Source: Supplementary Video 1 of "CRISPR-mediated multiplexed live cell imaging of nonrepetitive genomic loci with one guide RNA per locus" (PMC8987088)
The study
The authors develop Casilio, a CRISPR imaging method in which dCas9 and a guide RNA carrying many binding sites gather fluorescent proteins at a chosen nonrepetitive DNA sequence, and use it to follow chromatin in live human cells.

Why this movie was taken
It follows the two anchors of the MASP1-BCL6 chromatin loop, about 360 kb apart on the same chromosome, in one ARPE-19 (human retinal pigment epithelial) nucleus expressing dCas9. Clover (green) labels the 5' anchor near MASP1; iRFP670 (red) labels the 3' anchor near BCL6. Top row, left to right: Clover, iRFP670, merge (scale bar 5 µm), then enlargements of the blue and orange boxes (scale bars 1 µm), with arrowheads on the spots and their distance printed in µm. Each box holds one green-red pair (one allele). Bottom: pairwise 3D distance (y, µm) against time (x, min), line colours matching the boxes. Images are deconvolved maximum projections of confocal z-series, every 15 s for 10 min; levels are set to hide background nuclear fluorescence.

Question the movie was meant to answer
How does the distance between the two anchors behave over time at each allele, and how do the two alleles compare?

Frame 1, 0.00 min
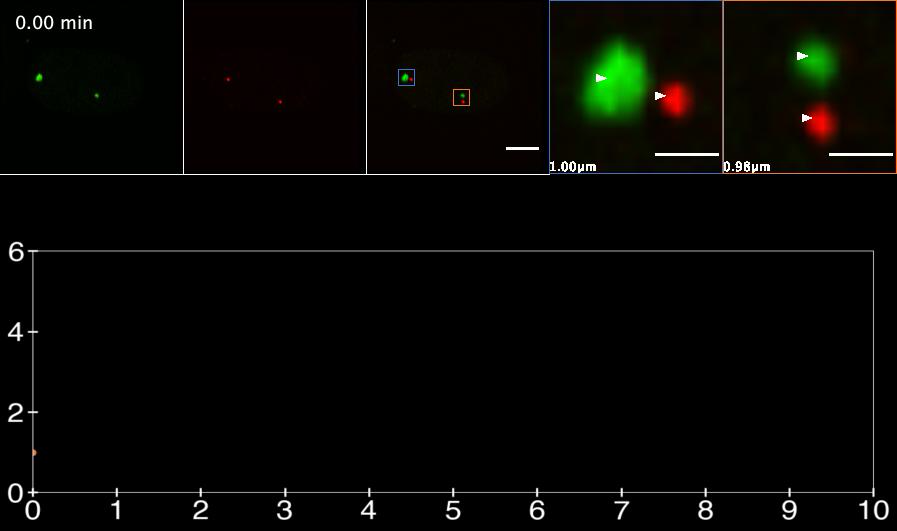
This ARPE-19 nucleus carries two copies of the MASP1-BCL6 region, and at each one dCas9 and its guide RNAs gather Clover at the 5' anchor and iRFP670 at the 3' anchor. About 360 kb of chromatin joins each pair, so their separation reports how that segment is folded at that moment. In mammalian cells generally, cohesin extrudes chromatin until it stalls at bound CTCF, bringing loop anchors together; cohesin release lets them part, while thermal motion jostles the fibre throughout. The movie asks whether the anchors here stay paired or keep changing distance, and whether two alleles sharing one nucleoplasm behave alike.

At the start, neither allele looks like a closed loop. The anchors are resolved as separate foci, 1.00 µm apart at the allele nearer the nuclear end and 0.98 µm at the more central one. That is wide for anchors held by a single cohesin complex, but it need not mean a segment without cohesin loops. In this study's HCT116 cells a different pair, the IER5L promoter and super-enhancer, sits about 0.6–1.1 µm apart in an untreated cell and 2–3 µm apart in a cell treated to degrade RAD21, and elsewhere such segments are mostly partly extruded and rarely fully open [PMC12695666]. The near-identical values are probably coincidence, since one time point cannot show coordination. The end-lying allele's Clover focus is much larger than the other three, perhaps from extra reporter accumulation or unresolved sister chromatids, which makes that anchor's exact position less certain.

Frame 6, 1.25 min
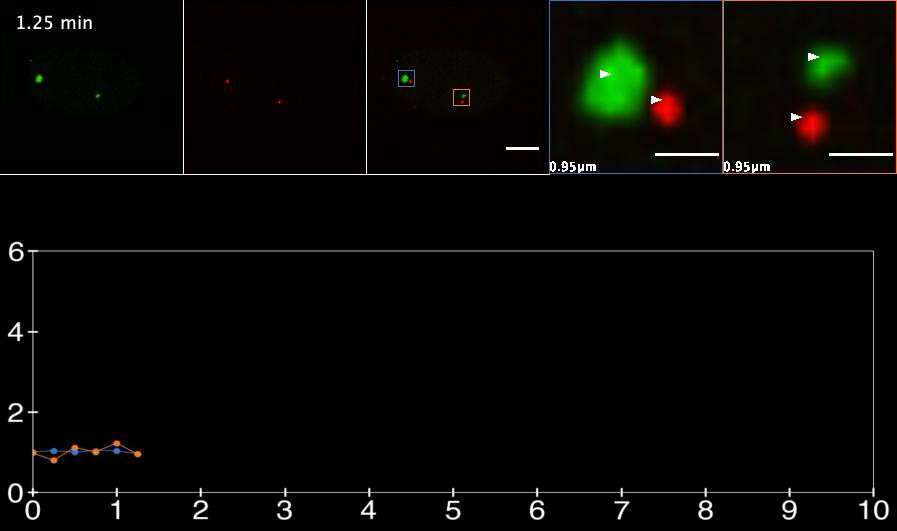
The anchors at both alleles stay apart, at about 1 µm, and keep jostling with no net approach, so neither copy closes a loop over these 75 seconds. At the more central allele the separation swings from 0.98 to 0.79, 1.11, 1.00, 1.22 and back to 0.95 µm, reversing at every 15 s step while the axis between the foci tilts. Such back-and-forth fits thermal motion of a flexible chromatin segment. Cohesin, which in other work extrudes roughly a kilobase per second or less, would reel in only a small part of 360 kb per step and would not push the anchors apart again.

The end-lying allele is steadier, between 0.95 and 1.04 µm. Its chromatin may be more confined, perhaps by tethering near the nuclear edge, but its large Clover focus could also damp the measured position. Both alleles read 0.95 µm now, yet their differing paths there support coincidence over coordination.

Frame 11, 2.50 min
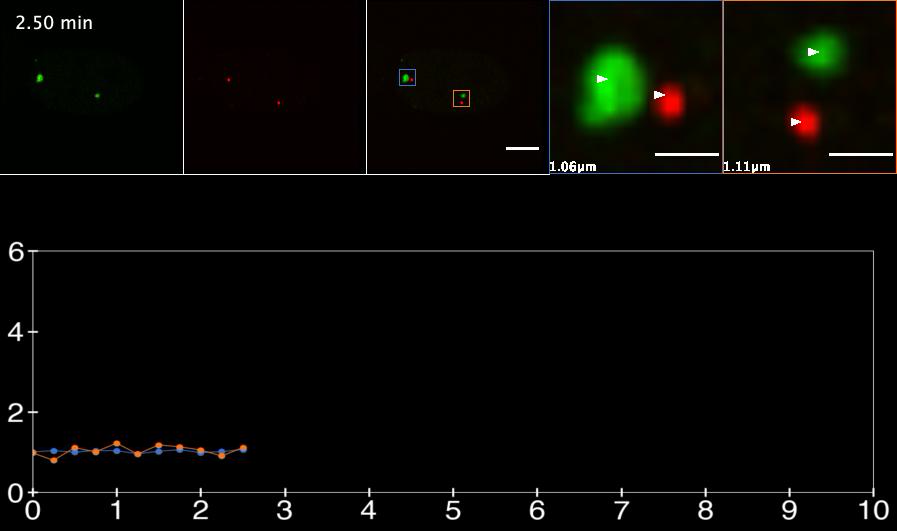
Both alleles keep their anchors about 1 µm apart, and neither copy shows net loop closure or opening over the first 2.5 minutes. At the more central allele the separation jumps from 0.95 to 1.18 µm, shrinks over three steps through 1.13 and 1.05 to 0.90 µm, then rebounds to 1.11 µm in 15 s. That shrinking run is the nearest thing yet to directed approach, but the quick rebound and the familiar range favour chance motion of a flexible fibre held around a preferred spacing. Slow extrusion beneath this jitter remains possible.

The end-lying allele stays within 0.95–1.06 µm, so the difference in mobility between the alleles persists. Its large Clover focus changes outline and grows a lobe while the distance barely moves. That focus may therefore contain several unresolved reporter clusters whose movements average out, which weakens the case for true confinement there.

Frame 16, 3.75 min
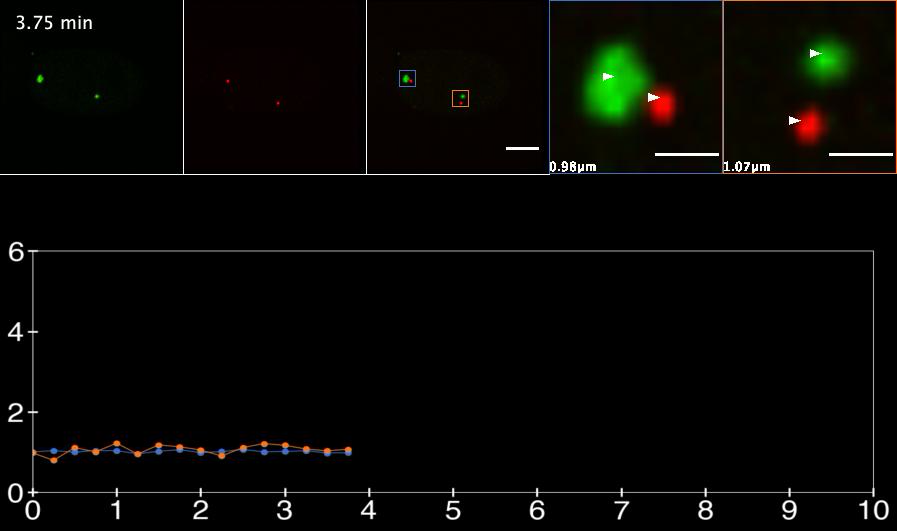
Neither allele closes or opens a loop; the anchors still wander around 1 µm. At the more central allele the chromatin stretches from 1.11 to 1.21 µm, then contracts through 1.17 and 1.08 to 1.03 µm before turning back to 1.07 µm. This is its second three-step contraction, and it stops even farther from closure than the first, so such runs look more like chance sequences in random fibre motion than progress by an extruding cohesin. The peak nearly matches the earlier 1.22 µm maximum, but two similar peaks are too few to show a limit on stretch.

The end-lying allele stays within 0.98–1.06 µm, yet its pair is turning in depth: seen in the image plane its foci draw in from about 0.9 to 0.8 µm while the 3D distance holds near 1 µm. Its iRFP670 focus therefore comes to touch the rim of the large Clover focus partly by lying above or below it, and this contact is not loop closure. A steady distance here does not mean an immobile segment. The Clover lobe disappears within 15 s with only a 0.06 µm change in distance, consistent with reporter rearranging inside that focus. Both alleles shorten slightly around 3.5 min, too little to suggest coordination.

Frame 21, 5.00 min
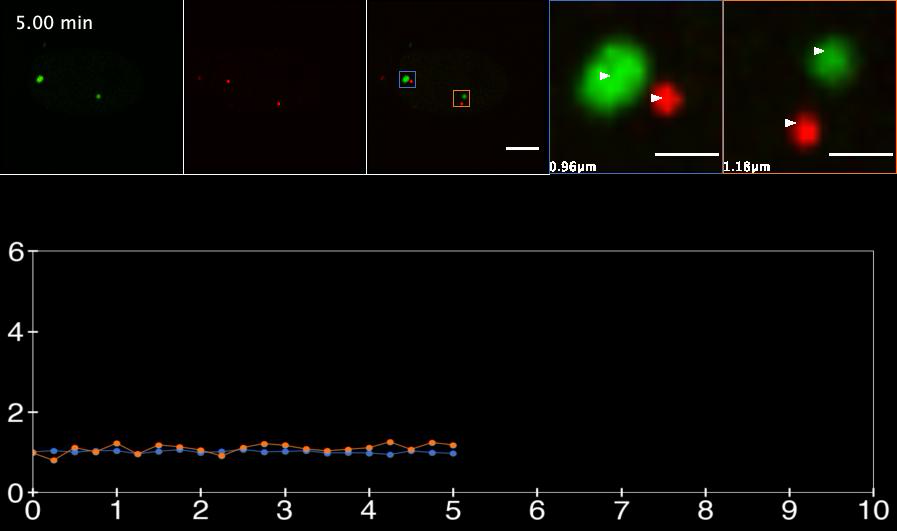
Halfway through the movie, neither allele has closed its loop, and the more central one keeps stretching and recoiling. Its anchors part from 1.07 through 1.11 to 1.25 µm, the widest yet, return to 1.07 µm within 15 s, then reopen to 1.23 and end at 1.18 µm. A stretch that recoils in a single step again fits fast random fibre motion, since neither extrusion nor slow refolding would reverse so quickly. The new maximum passes the earlier peaks only slightly, too little to say whether anything limits the stretch. The anchors have not come closer than 1.03 µm since 2.5 min, so this segment may be slightly more open, with no sign of progressive extrusion.

The end-lying allele stays within 0.94–1.03 µm. In three successive steps it shortens or lengthens as the other does the reverse, which argues against synchronized looping, though its own changes of 0.04–0.09 µm are close to what localization error alone can produce, and a small shift between channels could affect differently oriented pairs oppositely.

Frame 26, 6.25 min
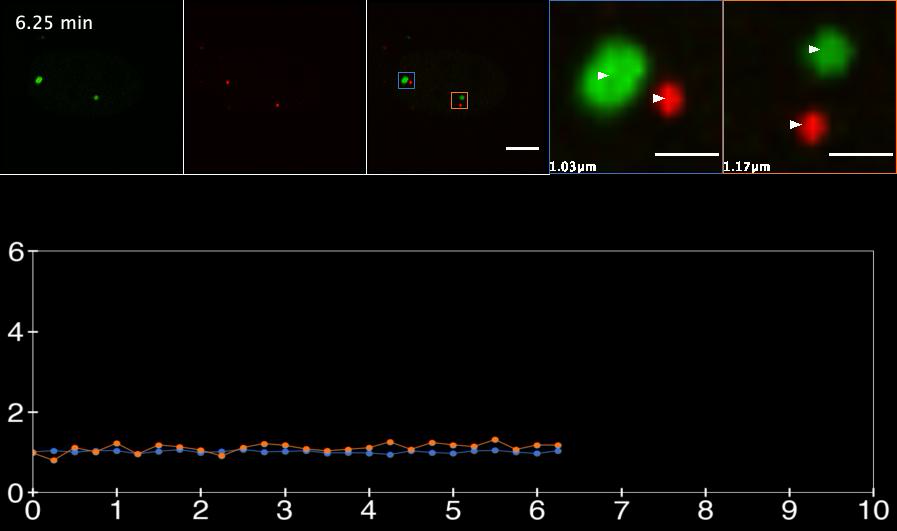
The more central allele stretches to 1.31 µm, its widest so far, then recoils to 1.06 µm within 15 s and returns to about 1.17 µm, still with no loop closure. The extremes probably grow as more random excursions are sampled. The iRFP670 focus is flattened at the peak, so anchor motion during the z-scan may exaggerate that single value. Even so, the separations have averaged about 1.15 µm since 2.75 min, against about 1.04 µm before, which supports a slightly more open segment. Slow refolding, or loss of small internal loops, could cause this, though so could chance.

The end-lying allele keeps to 0.96–1.04 µm while its large Clover focus changes outline. The alleles change in opposite directions in three of the five steps and together in two, as expected for two chromatin segments fluctuating independently.

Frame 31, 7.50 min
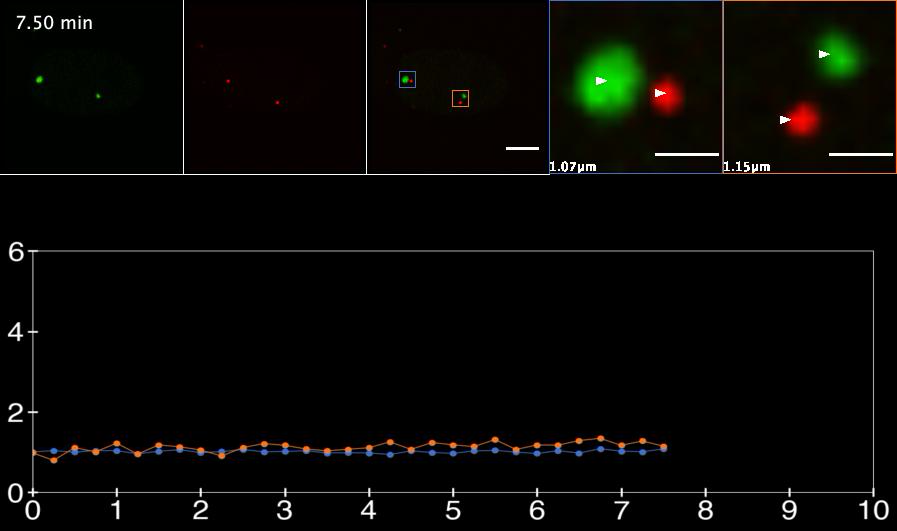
The more central allele opens further before partly recoiling, and neither copy closes a loop. Its anchors separate from 1.17 through 1.28 to 1.34 µm, a new maximum, then move to 1.17, 1.27 and 1.15 µm. This stretch builds over two steps and its iRFP670 focus stays compact at the peak, so motion during the z-scan explains it less easily than the 1.31 µm value. The five new separations average about 1.24 µm, against about 1.15 µm over the preceding minutes. That strengthens the case for slow loosening, probably slow refolding beneath the fast jitter, though the return to 1.15 µm keeps chance open; net extrusion toward closure looks unlikely.

The end-lying allele stays within 0.97–1.08 µm, barely extending its range. The axis between its anchors tilts in the opposite sense to the other allele's, so whole-nucleus rotation cannot explain both. Their distances again change oppositely in three of five steps, consistent with independent local motion.

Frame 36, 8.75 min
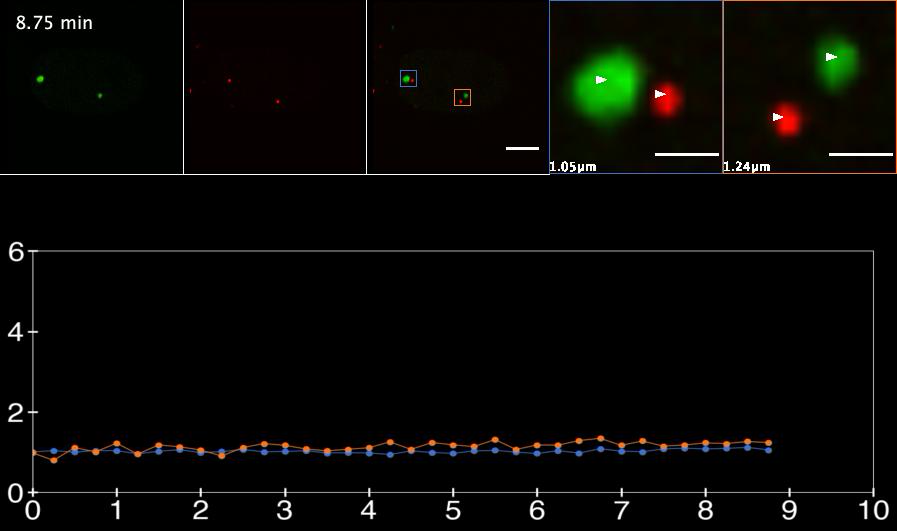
Neither allele closes its loop, and the more central one stays open while its jitter in distance quiets. Its anchors go from 1.15 through 1.17, 1.23, 1.21 and 1.26 to 1.24 µm, with no step above 0.06 µm, whereas earlier steps often exceeded 0.1 µm. The new values average about 1.22 µm, against 1.24 µm before, so the loosening has held but not progressed. The pair is not frozen, because its axis turns by more than 10° between 7.75 and 8.25 min at nearly constant length, so the segment swings without stretching. A calm minute like this can easily arise by chance and does not show that the fibre has settled into a stable fold.

The end-lying allele also widens slightly, to 1.08–1.11 µm for four time points, then drops to 1.05 µm as the outline of its Clover focus shifts. Because the focus reshapes at the drop, reporter rearrangement could explain part of this. A modest opening of both alleles could reflect a shared cause such as nuclear deformation or channel drift, but they change in the same direction in only three of five steps, so independent fluctuation remains the simpler reading.

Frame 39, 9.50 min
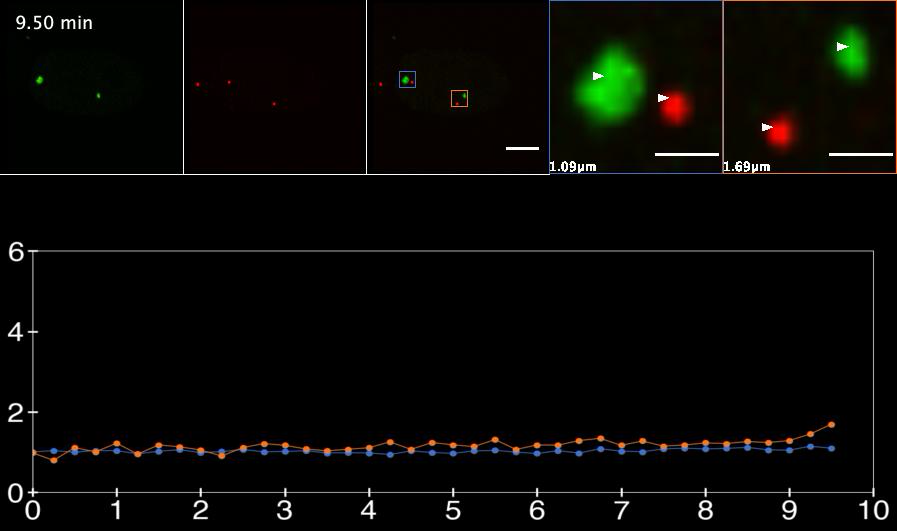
The more central allele now opens markedly: its anchors part from 1.24 through 1.28 and 1.45 to 1.69 µm, well past the previous 1.34 µm maximum. The last steps, 0.17 and 0.24 µm, are no faster than earlier jitter; what is new is that they add up instead of reversing. The 3' anchor near BCL6 does most of the moving: from 9.0 to 9.5 min it shifts about 0.35 µm relative to the other allele, while the 5' anchor shifts less than 0.1 µm. Both foci stay distinct and the iRFP670 focus compact, so a real stretch is likelier than a tracking error. The BCL6 side may have been pulled by its surroundings, or released as the segment lost internal folds or a cohesin loop. Cohesin is not labelled, so these are guesses, and a rare random excursion remains possible.

The end-lying allele reads 1.05, 1.05, 1.14 and 1.09 µm, so its new maximum is small. Both alleles widen together at 9.25 min, but the end-lying one shortens as the other makes its 0.24 µm step. The size of the central stretch, carried by one anchor, points to a mainly local event, not a nucleus-wide response.

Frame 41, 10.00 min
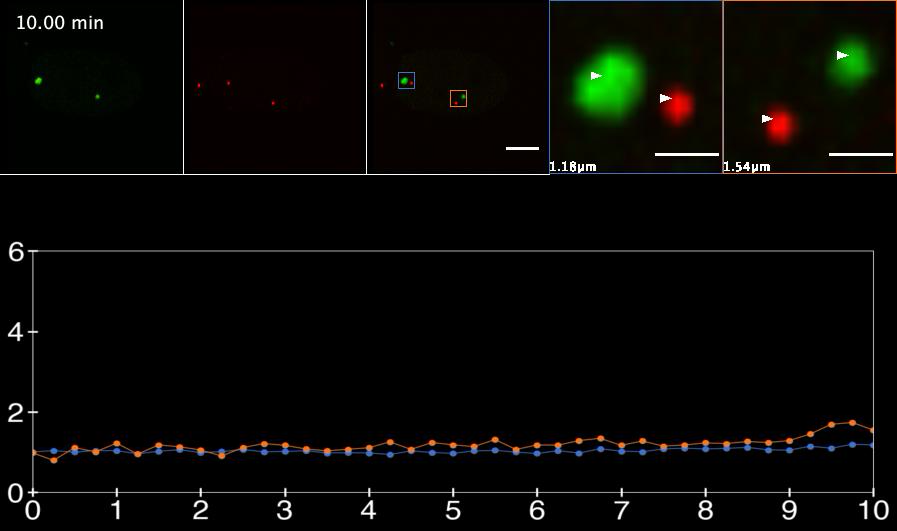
The more central allele's stretch peaks and begins to recoil: its anchors go from 1.69 to 1.73 µm, then back to 1.54 µm, still beyond anything before 9.5 min. The 3' anchor again does most of the moving, returning about 0.3 µm relative to the other allele in 15 s while the 5' anchor hardly shifts. The iRFP670 focus keeps its usual shape throughout. The Clover focus is still narrow and elongated at the peak and rounder at 1.54 µm, but this change is too small to account for the stretch. A partial recoil suits a flexible fibre making a large excursion. Loss of an internal cohesin loop would also allow it, and the movie ends before showing whether the segment refolds.

The end-lying allele widens to 1.19 and stays at 1.18 µm, and its pair now lies almost flat in the image plane. With both alleles ending wide, a small shared contribution, such as nuclear deformation or channel drift, is possible, but the central allele's much larger change is mostly local.

Over 10 minutes neither pair of anchors settles into close contact: one allele spans 0.79–1.73 µm, the other only 0.94–1.19 µm, so two copies in one nucleus behave differently.

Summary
In this ARPE-19 nucleus, dCas9 and guide RNAs gather Clover and iRFP670 at two anchors joined by about 360 kb of chromatin, so their separation reports how each copy is folded. At time zero the anchors of both alleles are already apart, at 1.00 and 0.98 µm. The central allele then jitters, reaching its minimum of 0.79 µm at 0.25 min and mostly reversing within one or two 15 s steps, as expected for thermal motion of a flexible fibre plus some localization error. From about 2.75 min it averages slightly wider, with peaks of 1.31 µm at 5.5 min and 1.34 µm at 6.75 min. After a calm spell to 8.75 min, successive steps add up to 1.69 µm at 9.5 and 1.73 µm at 9.75 min, mainly because the 3' anchor near BCL6 moves away, before partial recoil to 1.54 µm at 10 min. The end-lying allele stays near 1 µm until about 7.25 min, then drifts through 1.05–1.11 µm to a small late rise, ending at 1.18–1.19 µm. Cohesin and CTCF are unlabelled, so the cause of the opening is unknown.

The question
The movie answers it partly. Anchor distance fluctuates at both alleles but never collapses to a stable close contact. The central allele spans 0.79–1.73 µm and opens strongly after 9 min; the end-lying allele spans only 0.94–1.19 µm. The 0.00 and 2.50 min frames show similar distances, 6.25 and 8.75 min a modest divergence, and 9.50–10.00 min the clear one. Step by step the two distances change without correlation, so two copies in one nucleus behave differently and largely independently, although both end wide. Anchors about 1 µm apart need not be free of cohesin loops: in this study's HCT116 cells another pair (IER5L) reads about 0.6–1.1 µm in an untreated cell and 2–3 µm in a cell treated to degrade RAD21. The movie cannot show whether the loop ever closes, how long a closed state would last, or whether this difference is typical, because it covers one cell for 10 min. Ten minutes is short: in other human cells such anchors come close only about once per hour, for 6–19 min [PMC12695666].

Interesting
1. The central allele's late stretch accumulates over several steps and is carried mostly by the 3' anchor, which shifts about 0.35 µm relative to the other allele while the 5' anchor shifts less than 0.1 µm. It could reflect pulling by chromatin near BCL6, loss of internal cohesin loops, or a rare random excursion. I am fairly sure the stretch is real, since the foci are about 1.5 µm apart within the image plane at 10 min, but unsure why it happens. Longer imaging with acute RAD21 or WAPL depletion, plus transcription inhibition, would test these causes.

2. The end-lying allele's Clover focus stays large and changes shape, while its iRFP670 focus stays compact. It may hold excess reporter or unresolved sister chromatids, and could mute measured motion. The single compact iRFP670 focus on the same allele, and unequal foci in the study's other cells, lean toward excess reporter, but the cause is a guess. DNA FISH, a cell-cycle marker and swapped fluorophores would help.

3. The central pair's axis swings from across the nucleus to oblique by 8.75 min while lying nearly flat in the image plane. The end-lying pair turns little within the plane but tilts in depth, its in-plane separation falling to about 0.8 µm around 2.75–4.75 min while its 3D distance holds near 1 µm, and lying almost flat by the end. So it is less immobile than its distance suggests. Local chromatin drift or rotation seems likely, with moderate confidence. Tracking neighbouring loci and a lamina marker would separate it from nuclear deformation.

